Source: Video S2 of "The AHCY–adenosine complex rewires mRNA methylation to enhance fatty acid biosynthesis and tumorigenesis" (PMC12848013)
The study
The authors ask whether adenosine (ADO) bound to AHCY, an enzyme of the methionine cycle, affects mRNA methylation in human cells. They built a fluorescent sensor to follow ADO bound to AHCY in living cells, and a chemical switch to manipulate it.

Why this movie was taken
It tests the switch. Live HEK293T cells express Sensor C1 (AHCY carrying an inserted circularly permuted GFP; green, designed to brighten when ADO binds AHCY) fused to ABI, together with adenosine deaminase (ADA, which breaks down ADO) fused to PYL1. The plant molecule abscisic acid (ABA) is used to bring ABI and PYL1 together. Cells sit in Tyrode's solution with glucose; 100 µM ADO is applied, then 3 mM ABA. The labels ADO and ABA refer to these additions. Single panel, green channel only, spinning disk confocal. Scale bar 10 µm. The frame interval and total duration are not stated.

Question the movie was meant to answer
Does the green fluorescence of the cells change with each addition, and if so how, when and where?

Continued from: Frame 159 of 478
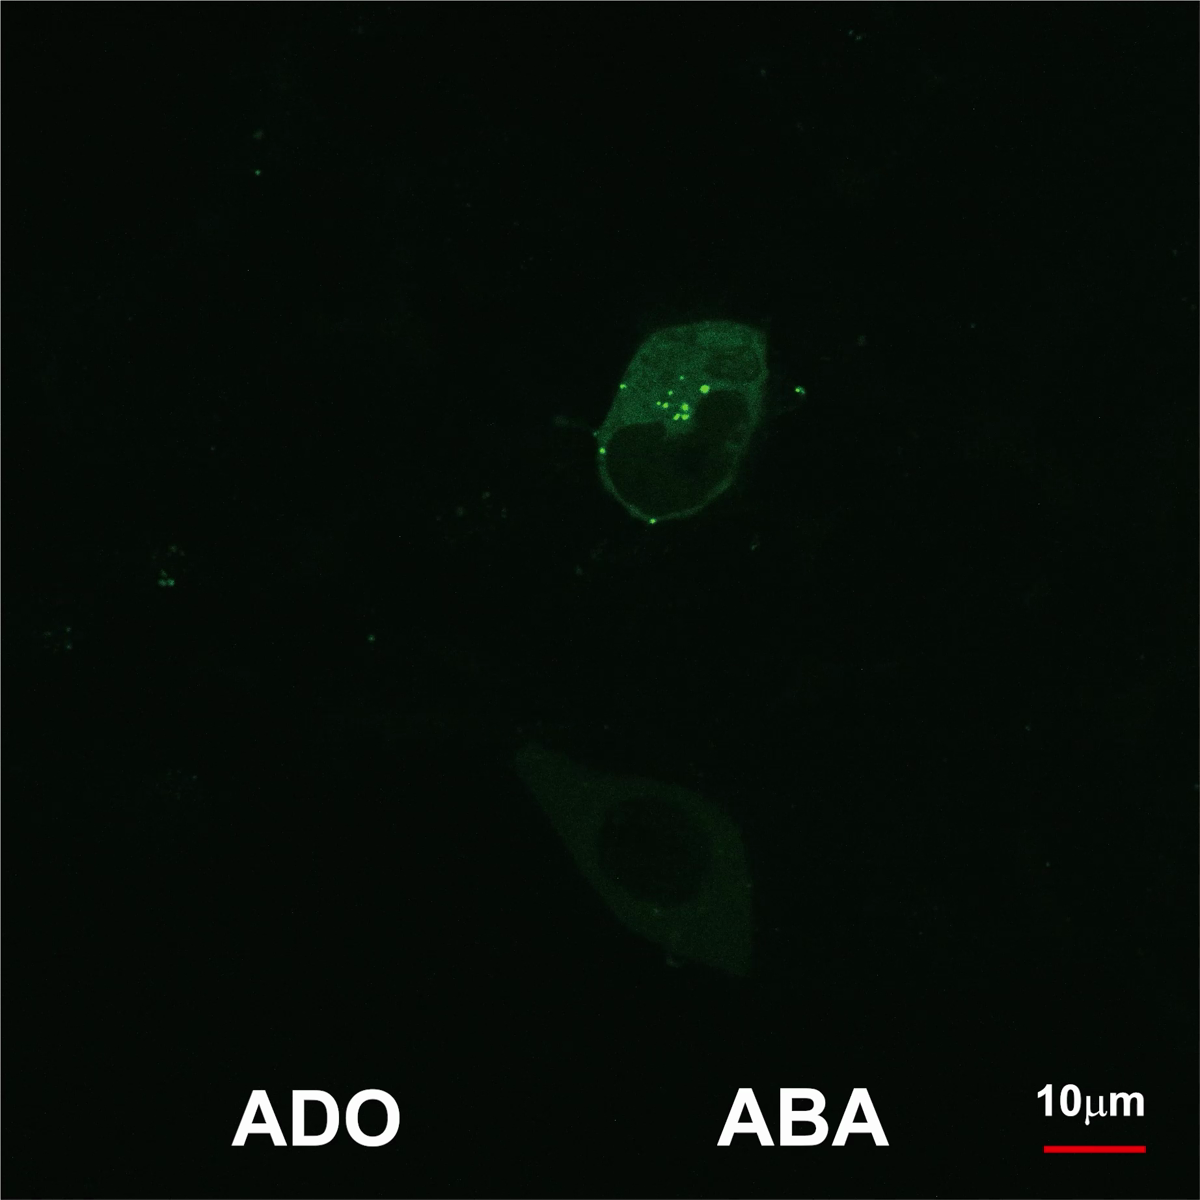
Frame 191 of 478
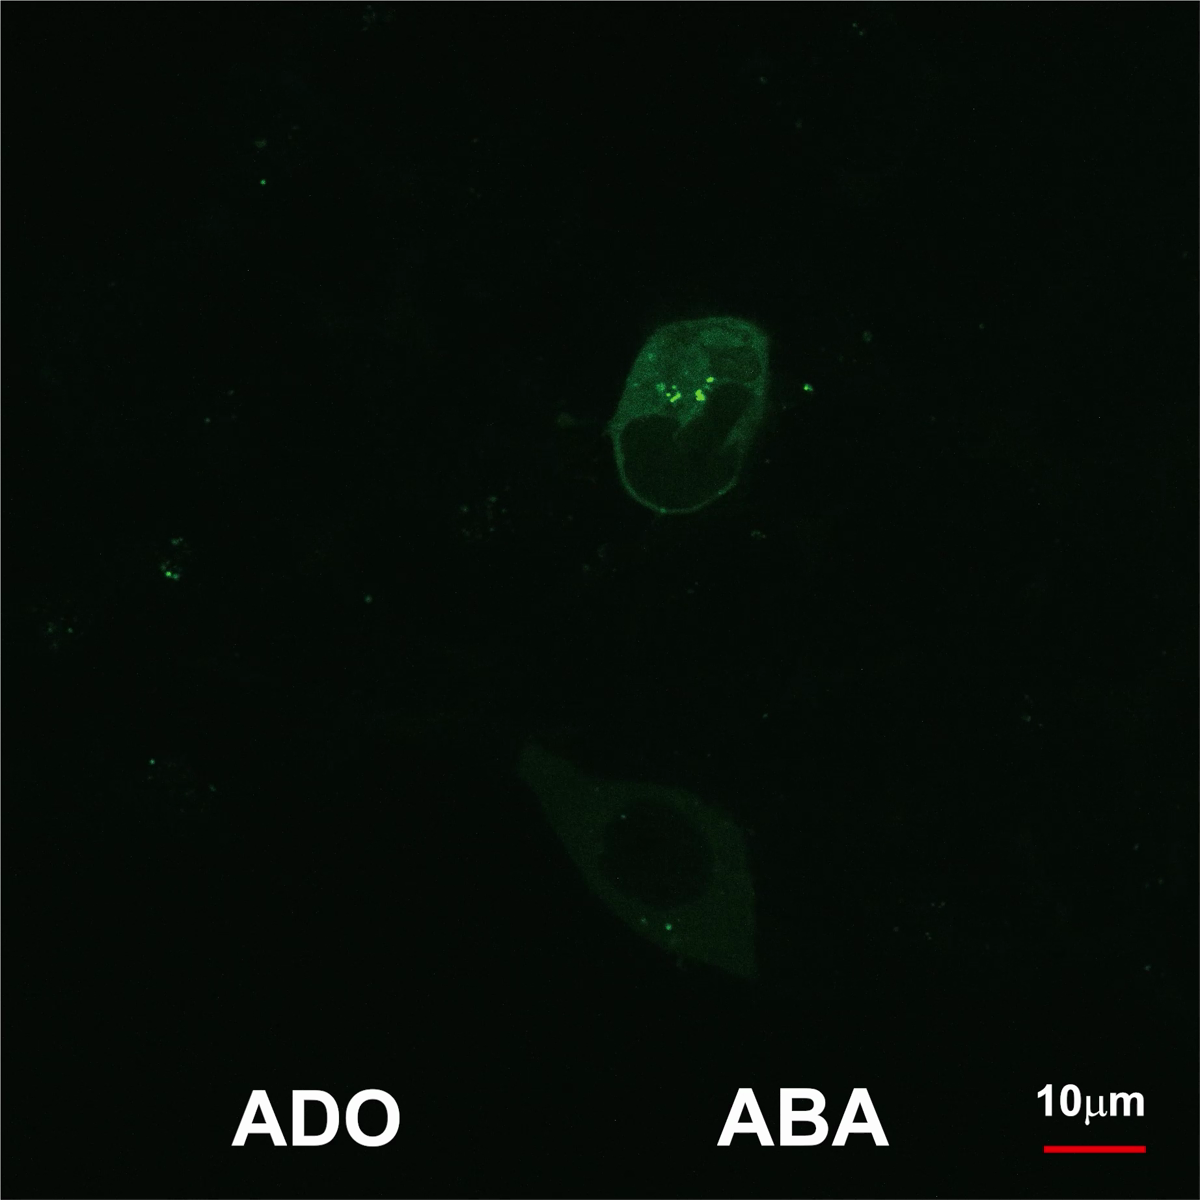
Sensor C1 stays loaded after ABA in both HEK293T cells. The rounder cell's cytosol holds level over three successive recorded images, about 1.4 times its pre-ADO level, and the spindle-shaped cell even brightens slightly to about 1.6 times its own. If ADA is docking, it is not yet lowering bound ADO. ABA entry may be limiting, or fresh ADO from the bath may refill AHCY as fast as ADA removes it locally. The slow sag in the rounder cell has also paused, so ABA causes no immediate loss of fluorescence; an acidification quick enough to dim the sensor at once is not seen.

In the last step, a tongue of cytoplasm appears within the rounder cell's probable nucleus, its nucleolus-like spot drops out of view, the rim puncta fade, and puncta become clearer in the spindle-shaped cell. Together these suggest a small change in focal plane or cell shape, and the tongue fits a fold in a lobed nucleus. The lysosome reading of the puncta needs a caveat: acid usually quenches GFP-based sensors, so autofluorescence or non-acidic vesicles are also possible.

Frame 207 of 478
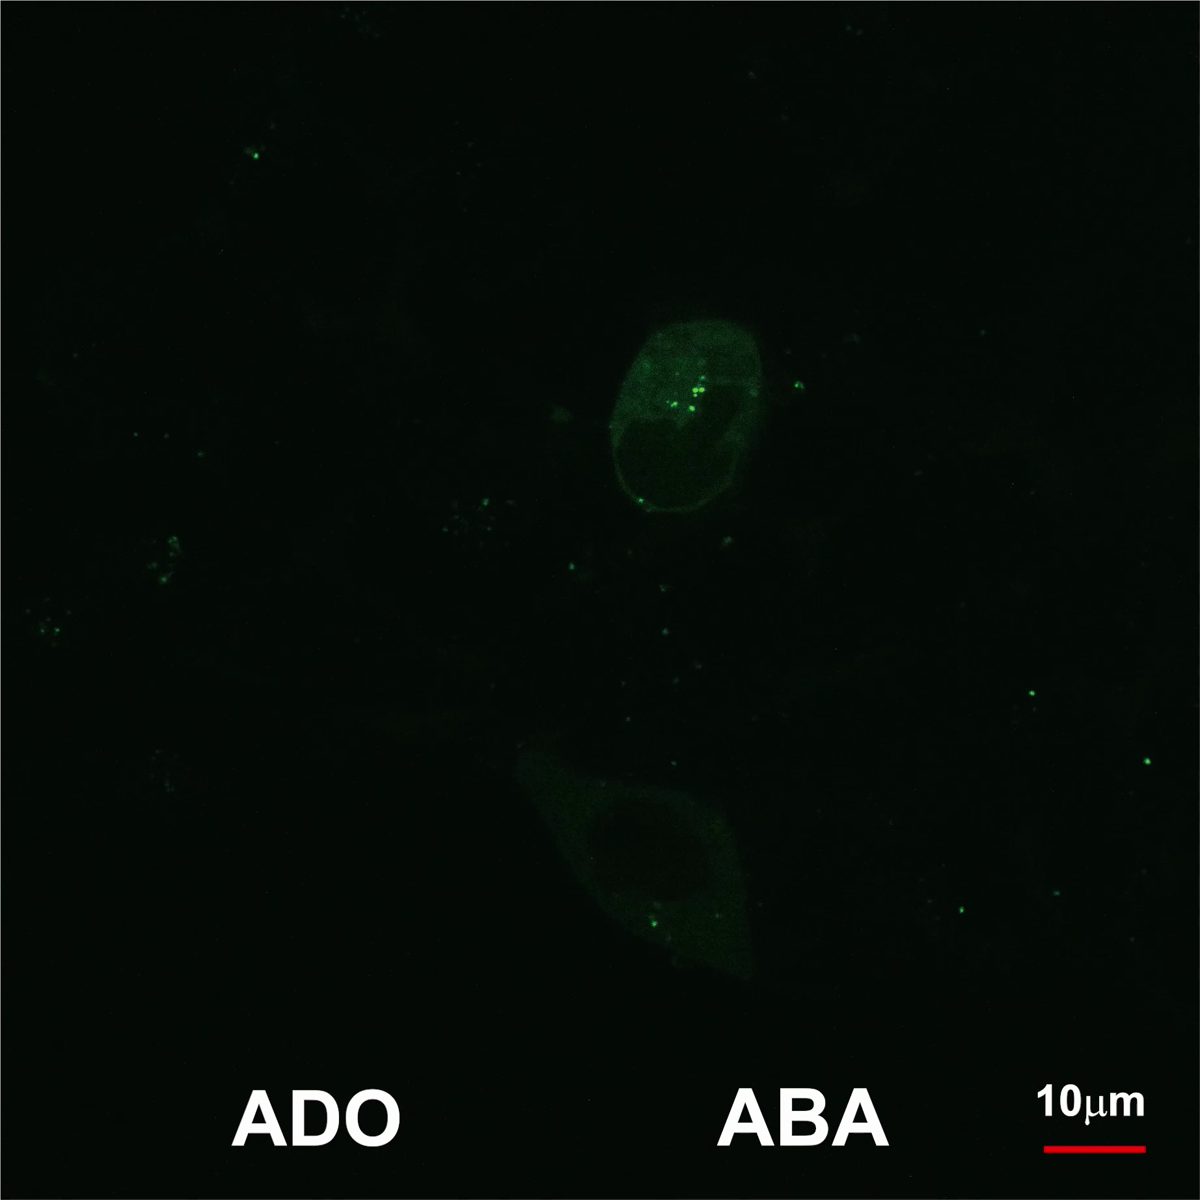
Sensor C1 now dims sharply in both HEK293T cells, the first clear fall since ABA, as expected if ADA has docked through PYL1-ABI and is deaminating ADO beside AHCY. The rounder cell's cytosol and thin rim lose about 40% of their signal between one recorded image and the next, after holding level over the three before it. The spindle-shaped cell loses about a quarter in the same step, so the response is shared. The spindle-shaped cell is still above its own resting level, but the rounder cell has already dropped nearly a fifth below its pre-ADO level. Removing added ADO alone would bring the sensor back to rest; going below it needs endogenous ADO bound at rest, or a loss unrelated to ADO, such as acidification by ABA or a change of focus or shape.

The rounder cell's central puncta stay bright while the cytosol around them dims, which counts against weaker illumination and suggests they hold material that does not report ADO. New specks between the cells and softer edges point to some focus shift. A fall that persists would strengthen the unloading reading without proving it.

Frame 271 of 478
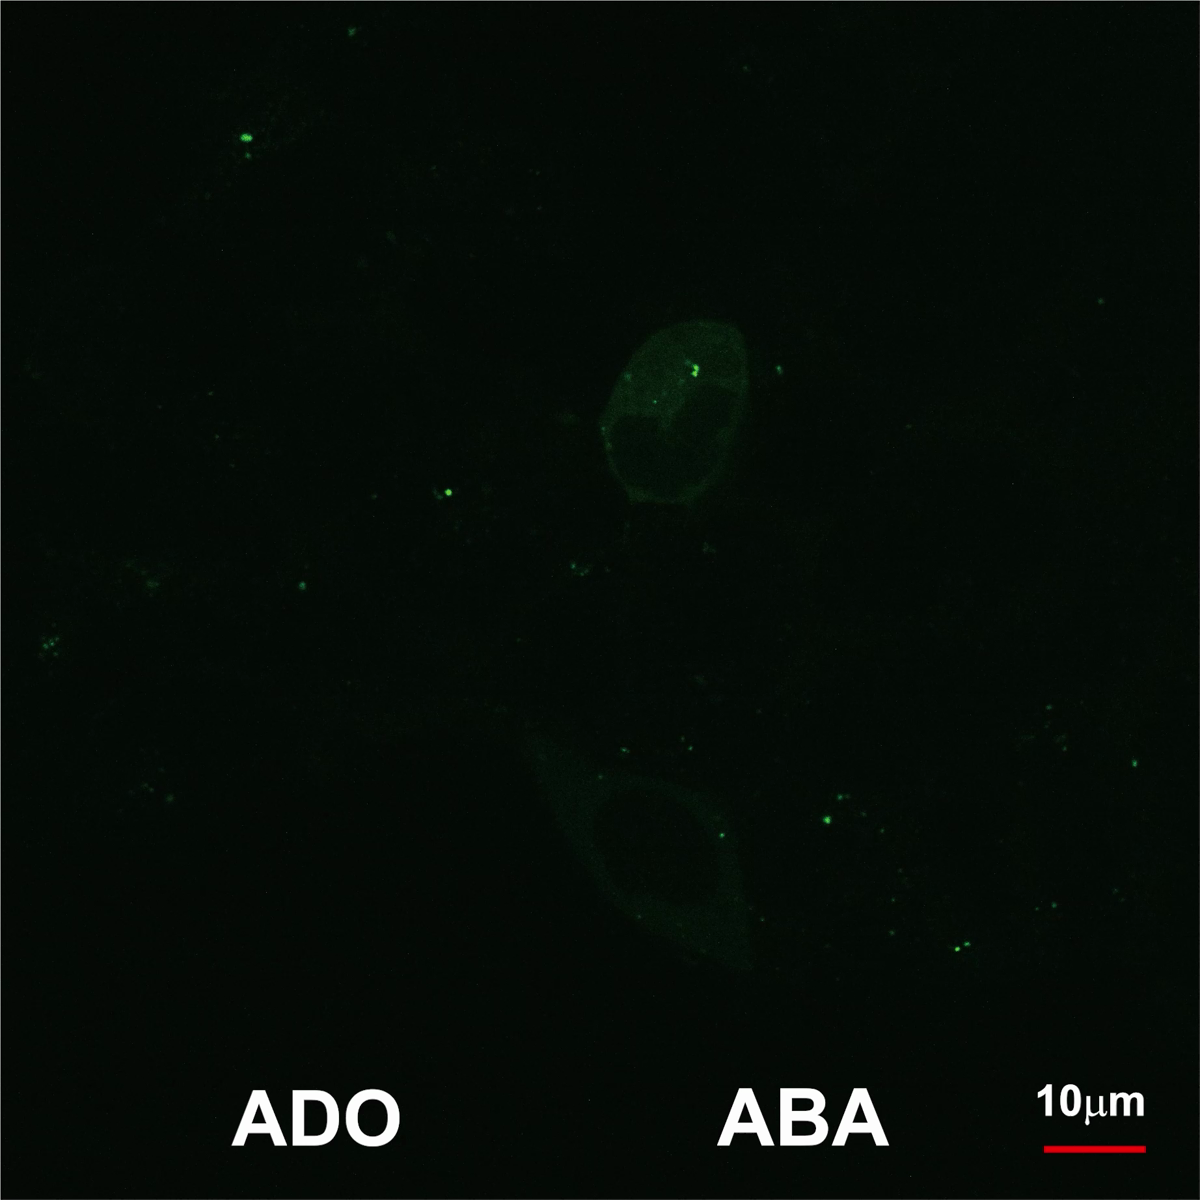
Sensor C1 continues to unload in both HEK293T cells, so the fall after ABA is sustained. The rounder cell's cytosol dims in progressively smaller steps and then levels at a little over half its pre-ADO signal. The spindle-shaped cell levels only slightly below its own resting signal. A decaying fall fits ADA held beside AHCY and deaminating ADO as it dissociates, with rebinding progressively suppressed. AHCY in its NADH form binds ADO with high affinity in vitro (PMC8044520), so slow release could contribute. The levelling may mark a new balance between ADA and ADO still entering from the bath.

The spindle-shaped cell's return to near rest is what unloading of added ADO predicts. The rounder cell's deeper fall means that cell lost something more, perhaps endogenous ADO, or fluorescence through acidification or a change in shape and focus. An abrupt fall like this is unlike the slow sag before ABA, which argues against bleaching alone. The rounder cell's central puncta thin to a compact pair that stays bright. The spindle-shaped cell's probable nucleus occupies a larger part of the section than before, so focus or cell shape is changing too.

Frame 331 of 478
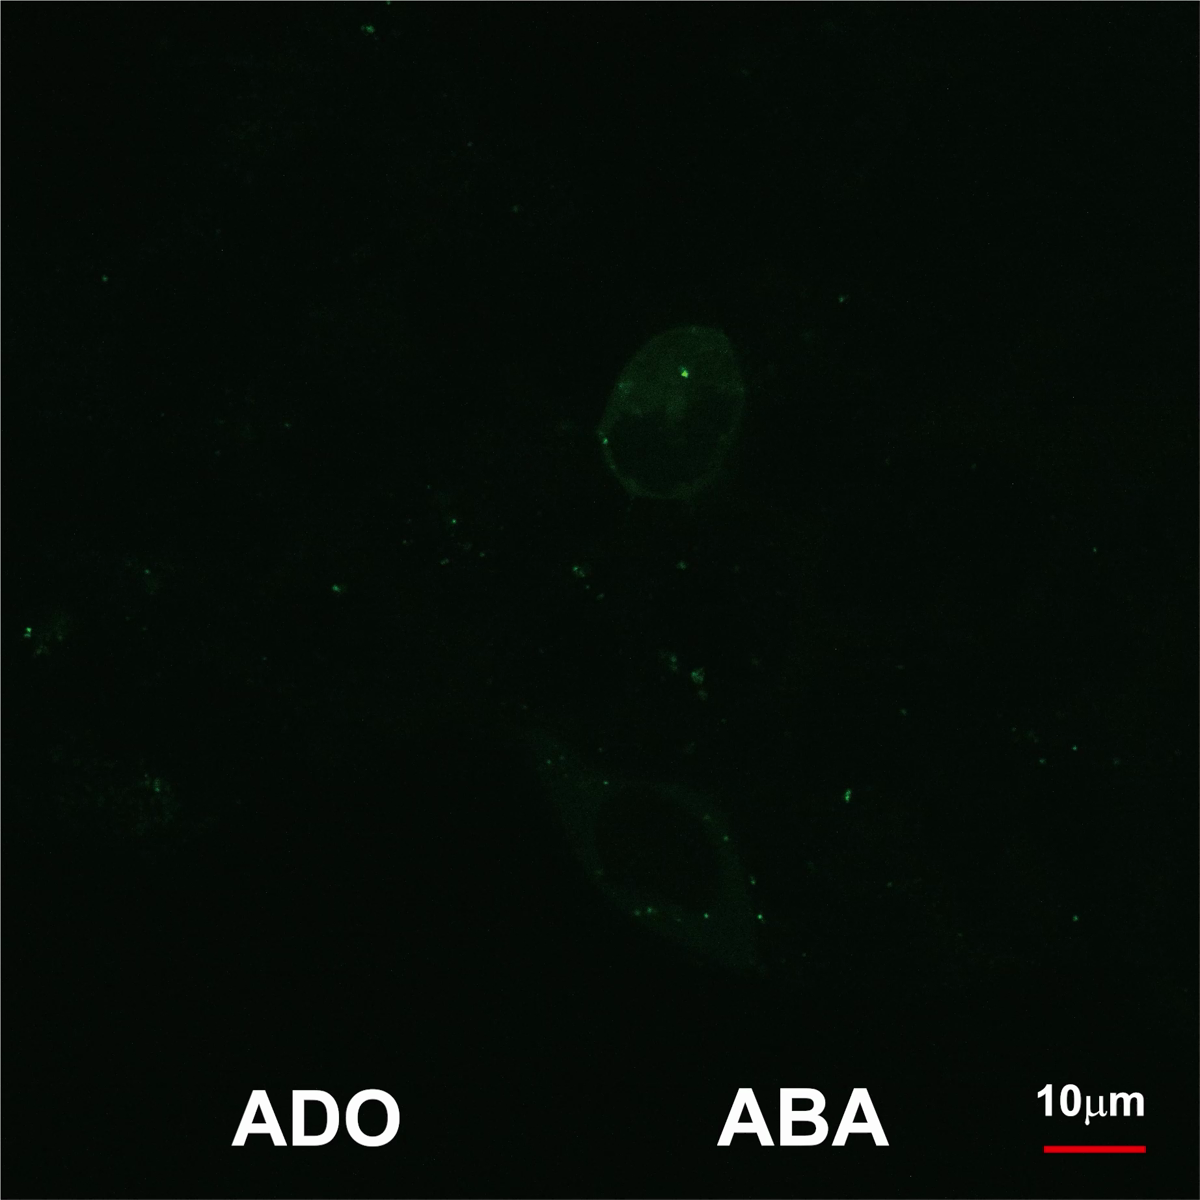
Sensor C1 is nearly level in its low state in the rounder HEK293T cell. Its cytosol holds and then loses only about 6% in one small step, standing out slightly less from the probable nucleus, and remains at about half its pre-ADO signal. The spindle-shaped cell's diffuse signal is steady, close to its own resting level. This fits docked ADA keeping AHCY largely clear of the added ADO, with any small remaining decline set by ADO release and resupply from the bath. Little bound ADO may be left to lose. Since the two cells settle at such different fractions of their resting signals, ADO removal need not be the only influence on the rounder one; its outline has also become smaller and simpler.

The rounder cell's bright pair gives way to a dimmer cluster and then a single bright spot, while puncta appear along the spindle-shaped cell's margin. Vesicle movement or focal drift could explain both. Puncta this variable are a weak standard for judging illumination.

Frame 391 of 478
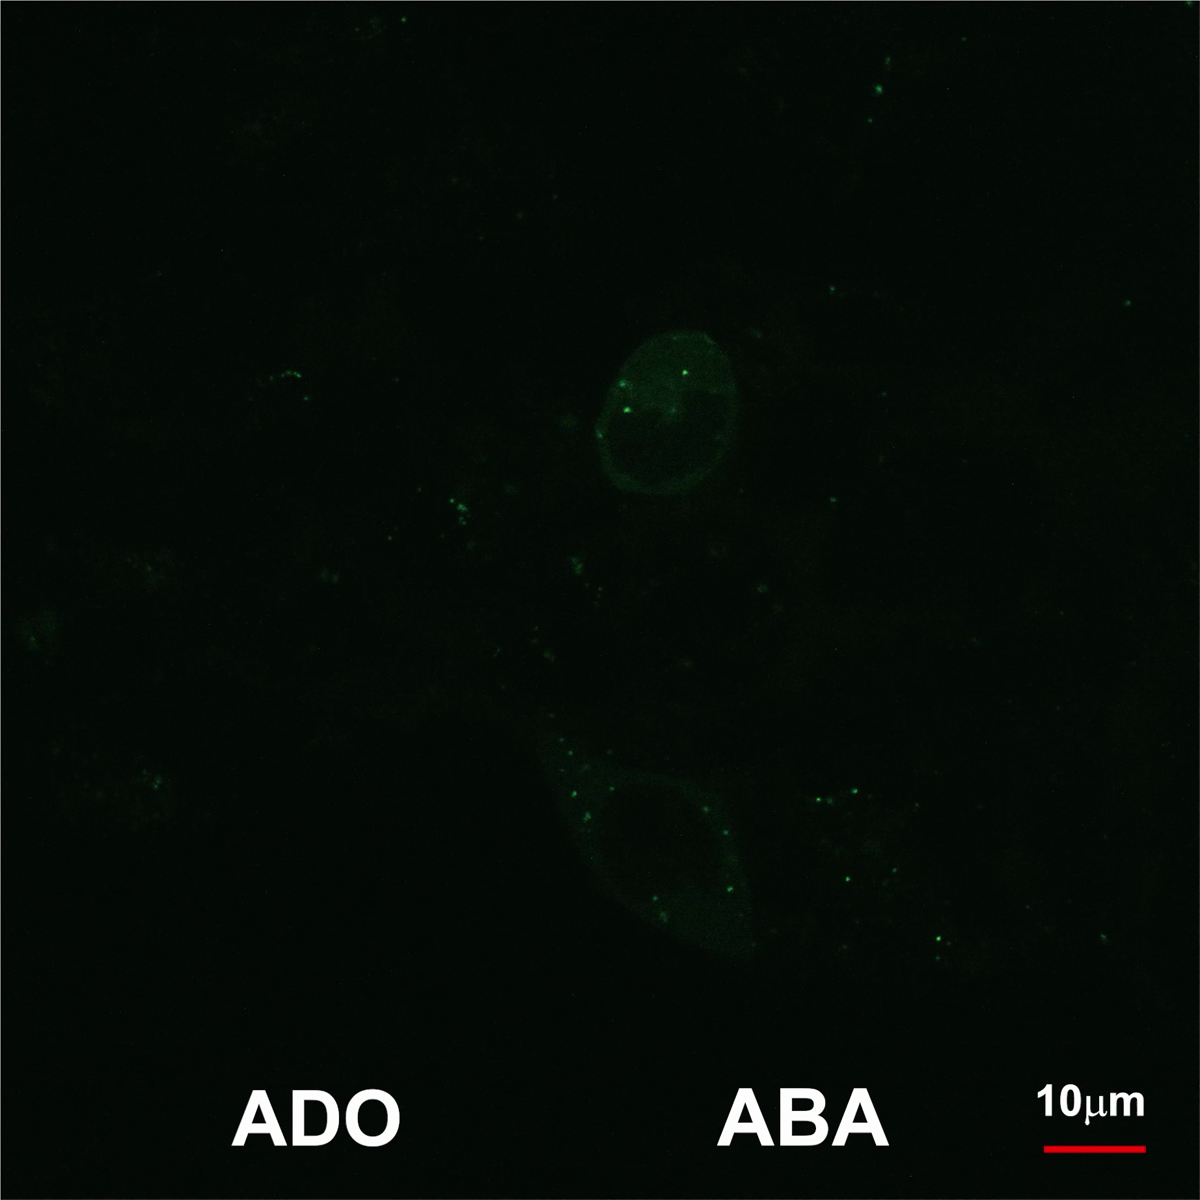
Sensor C1 now seems to have settled at a low level in the rounder HEK293T cell. Its cytosol and rim stay faint with no clear further fall, and they stand out from the dark compartment at least as well as before. A new balance is now more plausible, with docked ADA removing ADO about as fast as the bath resupplies it. The remaining glow could be residual ADO-bound sensor or the dim ADO-free form. Continuous bleaching would be expected to keep eroding the signal, so the levelling counts somewhat against it, but an acidification by ABA that has stabilised would look the same. The spindle-shaped cell's diffuse signal is also steady.

Puncta keep moving without a matching cytosolic change: a second bright one appears at the rounder cell's compartment border, and several collect in the spindle-shaped cell's tapered end. Similar clusters shift between the two cells, so they may be autofluorescent vesicles in neighbours expressing little or no sensor.

